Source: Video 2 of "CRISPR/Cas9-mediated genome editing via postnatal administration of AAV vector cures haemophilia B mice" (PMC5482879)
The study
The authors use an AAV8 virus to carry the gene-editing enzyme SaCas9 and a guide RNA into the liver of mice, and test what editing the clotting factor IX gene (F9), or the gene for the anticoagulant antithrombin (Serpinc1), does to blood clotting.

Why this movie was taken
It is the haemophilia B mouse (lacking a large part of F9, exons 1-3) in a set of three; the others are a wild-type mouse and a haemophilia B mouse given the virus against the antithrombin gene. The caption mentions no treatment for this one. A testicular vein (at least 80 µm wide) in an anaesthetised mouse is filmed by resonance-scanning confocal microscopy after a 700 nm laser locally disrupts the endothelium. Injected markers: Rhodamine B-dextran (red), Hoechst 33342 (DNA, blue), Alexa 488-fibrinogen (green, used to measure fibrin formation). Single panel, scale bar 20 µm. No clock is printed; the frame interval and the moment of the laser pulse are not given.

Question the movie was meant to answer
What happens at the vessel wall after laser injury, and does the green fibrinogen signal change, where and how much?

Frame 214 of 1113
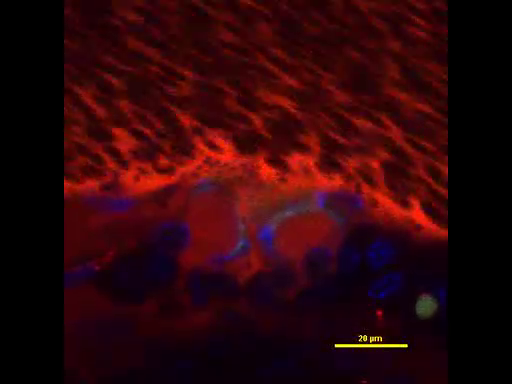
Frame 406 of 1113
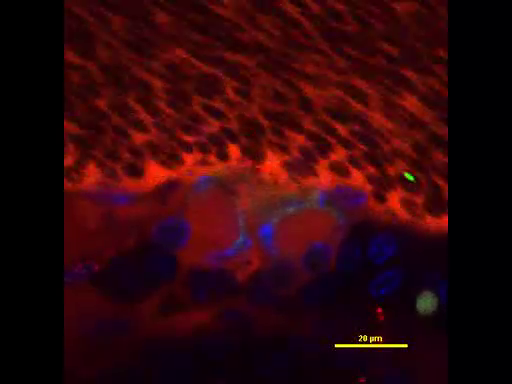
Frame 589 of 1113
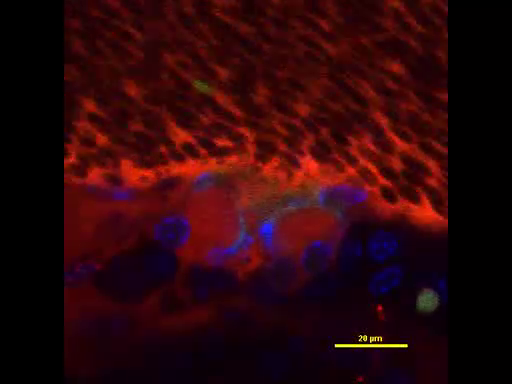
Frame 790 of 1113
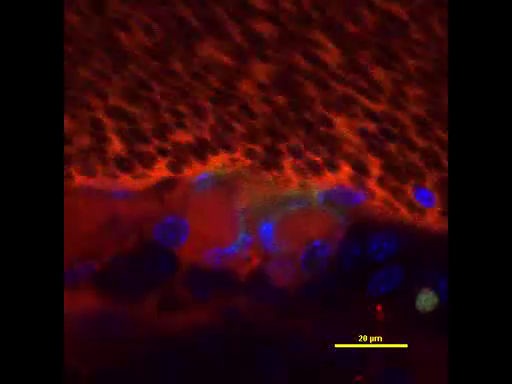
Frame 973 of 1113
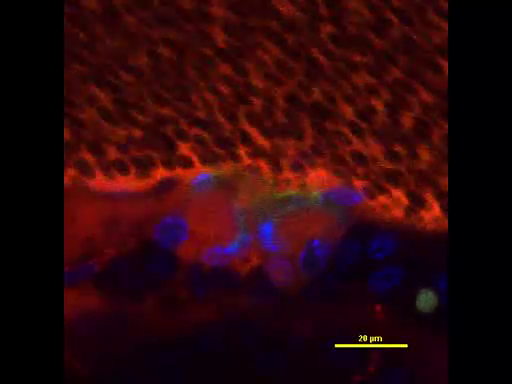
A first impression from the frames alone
Fibrinogen signal builds slowly in the injured wall after the platelet mound has gone, despite missing factor IX. Seen: a diffuse haze strengthens over hundreds of frames with nearly steady dextran, and similar sections near frames 375, 720 and 1111 get successively brighter. By frame 1111 it caps both spaces, with a separate fibrinogen-tinged patch on the downstream space. Plasma fibrinogen signal also rises, so local excess is modest. Known: tissue factor can make some thrombin without factor IX. Inference: coagulation may continue at low rate in the wall, where product is protected from flow, rather than on platelets; passive trapping or laser-damaged protein binding fibrinogen is an alternative.

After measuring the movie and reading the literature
Weak fibrinogen build-up in haemophilic vein wall
In one mouse lacking clotting factor IX, labelled fibrinogen rose modestly more in the laser-injured vein wall than in the passing plasma over about five minutes; the paper's own graph already plots the rise, and nothing in the movie shows that it is clotted fibrin.

When a laser damages the lining of a small vein, blood first makes a loose surface clump; fibrin then stabilises the injury. Without factor IX the second step should be weak. The tests that would prove fibrin here (fibrin antibody, thrombin or tissue factor blockade, inert protein, repeat mice) cannot be run on this movie, so the cause is untested. What follows is one injury in one mouse.

The early mound is largely gone by about frame 160 (supplied frames), and a smooth green tinge grows in the layer capping two dextran-filled wall spaces. Between frames 101 and 799 raw green rises 1.6-1.9-fold there with flat dextran and a steady reference cell. Plasma brightens too, and accounts for 34-50% of the rise. Divided by plasma of equal dextran, the layer gains only 13-22% over the whole movie, and growth almost stops after a plane change near frame 800. That is close to the condition the first reader said would refute the idea.

The local part is nevertheless real. Excess over plasma increases in 3 of 3 cap regions and 0 of 4 controls. In a blind grid, 37 of 170 tiles in the injury box gain against 5 of 496 outside, 3 of those 5 at the autofluorescent reference cell. Slopes survive correction for focus markers. Two corrections apply: the rise starts near the beginning, and the striking final frames are a focus jump.

In 2 of 2 other movies, wild type and antithrombin-edited, strong green also appears on the wall side, with late excess three to four times higher (settings and vessels may differ). The haemophilic layer may be a faint version of that reaction; I put some true fibrin at about even odds. Passive retention by damaged matrix, at a nearly fixed multiple of plasma, explains most of the numbers almost as well. 'In the wall rather than on platelets' is unsupported, because platelets are unlabelled.

The paper already plots the rise: the HB trace in Fig. 4d reaches roughly 150-200 units against about 280 and 550, with a terminal spike matching the focus jump. The text does not discuss it. The nearest outside paper I opened, on factor VIII-deficient blood under venous flow, also finds a modest residual signal and reads it as platelet-bound fibrinogen, not fibrin.

What is left is mainly caution for readers of the figure: a third to a half of the rise in my regions is plasma brightening, and the HB still captioned 5 min matches the movie's first frame by eye. The result is real, modest and already in print.

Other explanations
1) Passive retention by laser-denatured matrix, collagen or integrins, following plasma. FOR: plasma-normalised ratio rises only 13-22%; decelerating; no inert protein control. AGAINST: ratio rose 10-36% between frames 101 and 799 while the control ratios stayed flat or fell; dextran-filled spaces do not retain it, but dextran is not size- or charge-matched. About 0.38 as the sole cause.

2) Plasma label rise only. FOR: accounts for 34-50% of the raw rise. AGAINST: increments are 2-3 times the plasma-like increment. About 0.07 as the sole cause. The plasma rise is unexplained (label mixing, flow or haematocrit, plane); plasma at red 40 is flat in the antithrombin-edited mouse, 13.9 to 14.1, and near flat in wild type, 13.9 to 14.8.

3) Focus, drift or gain. FOR: focus correlation 0.71; plane change near 800; end jump. AGAINST: slopes survive regression; reference cell flat to 799. About 0.03 as the sole cause.

4) Residual labelled platelets. FOR: bright green bodies in the early mound. AGAINST: later signal is smooth and not punctate. About 0.02 as the sole cause; no platelet marker to settle it.

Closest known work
Nearest: PMC5482879 (opened, source). Fig. 4d plots the same rise. What is left: the wall location, the plasma correction, and the mismatch of the Fig. 4c still with the end of the movie.

PMC3827262 (opened at passages), nearest outside paper: severe FVIII-deficient human blood on collagen/tissue factor at venous shear accumulates modest fibrin(ogen) with little change after 3 min, read by its authors as platelet-bound fibrinogen, not fibrin. Same: weak residual signal without the tenase. Differs: in vitro, FVIII, signal overlies platelets. It speaks against assuming fibrin here.

PMC5802762 (opened at passages): absent FVIII leaves platelets but strongly cuts fibrin(ogen) at an injury and gives unstable plugs. Same: low signal, instability. Differs: microfluidic, FVIII.

PMC2861630 (opened at passages): fibrin(ogen) position on venous-shear thrombi; nothing on haemophilia in the passages returned.

PMC7664321 (opened at passages): intravital methods review; no matching result in the passages returned.

PMC5056527 (abstract only): extravascular factor IX on collagen IV.

PMC1852205 could not be opened. A search for prothrombinase localisation in haemophilic mice returned no matching paper.

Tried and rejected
Frame 1111 as endpoint: rejected as a focus jump. Blue-green arcs as fibrin: rejected, present in frame 1 and following focus. Gain drift: rejected by the reference cell to frame 799; after that the cell dims, probably out of focus, so the late half lacks this check. Hand-picked regions as the source of the result: checked with a blind tile grid. Display gamma: true curve unknown; 1.5 and 2.2 tried. My earlier figure of '2-3 times plasma, about 40% plasma-like' is replaced by measured shares of 34-50%. Pixel correlation of Fig. 4c with the movie could not be run. Platelet identity of the mound cannot be tested.

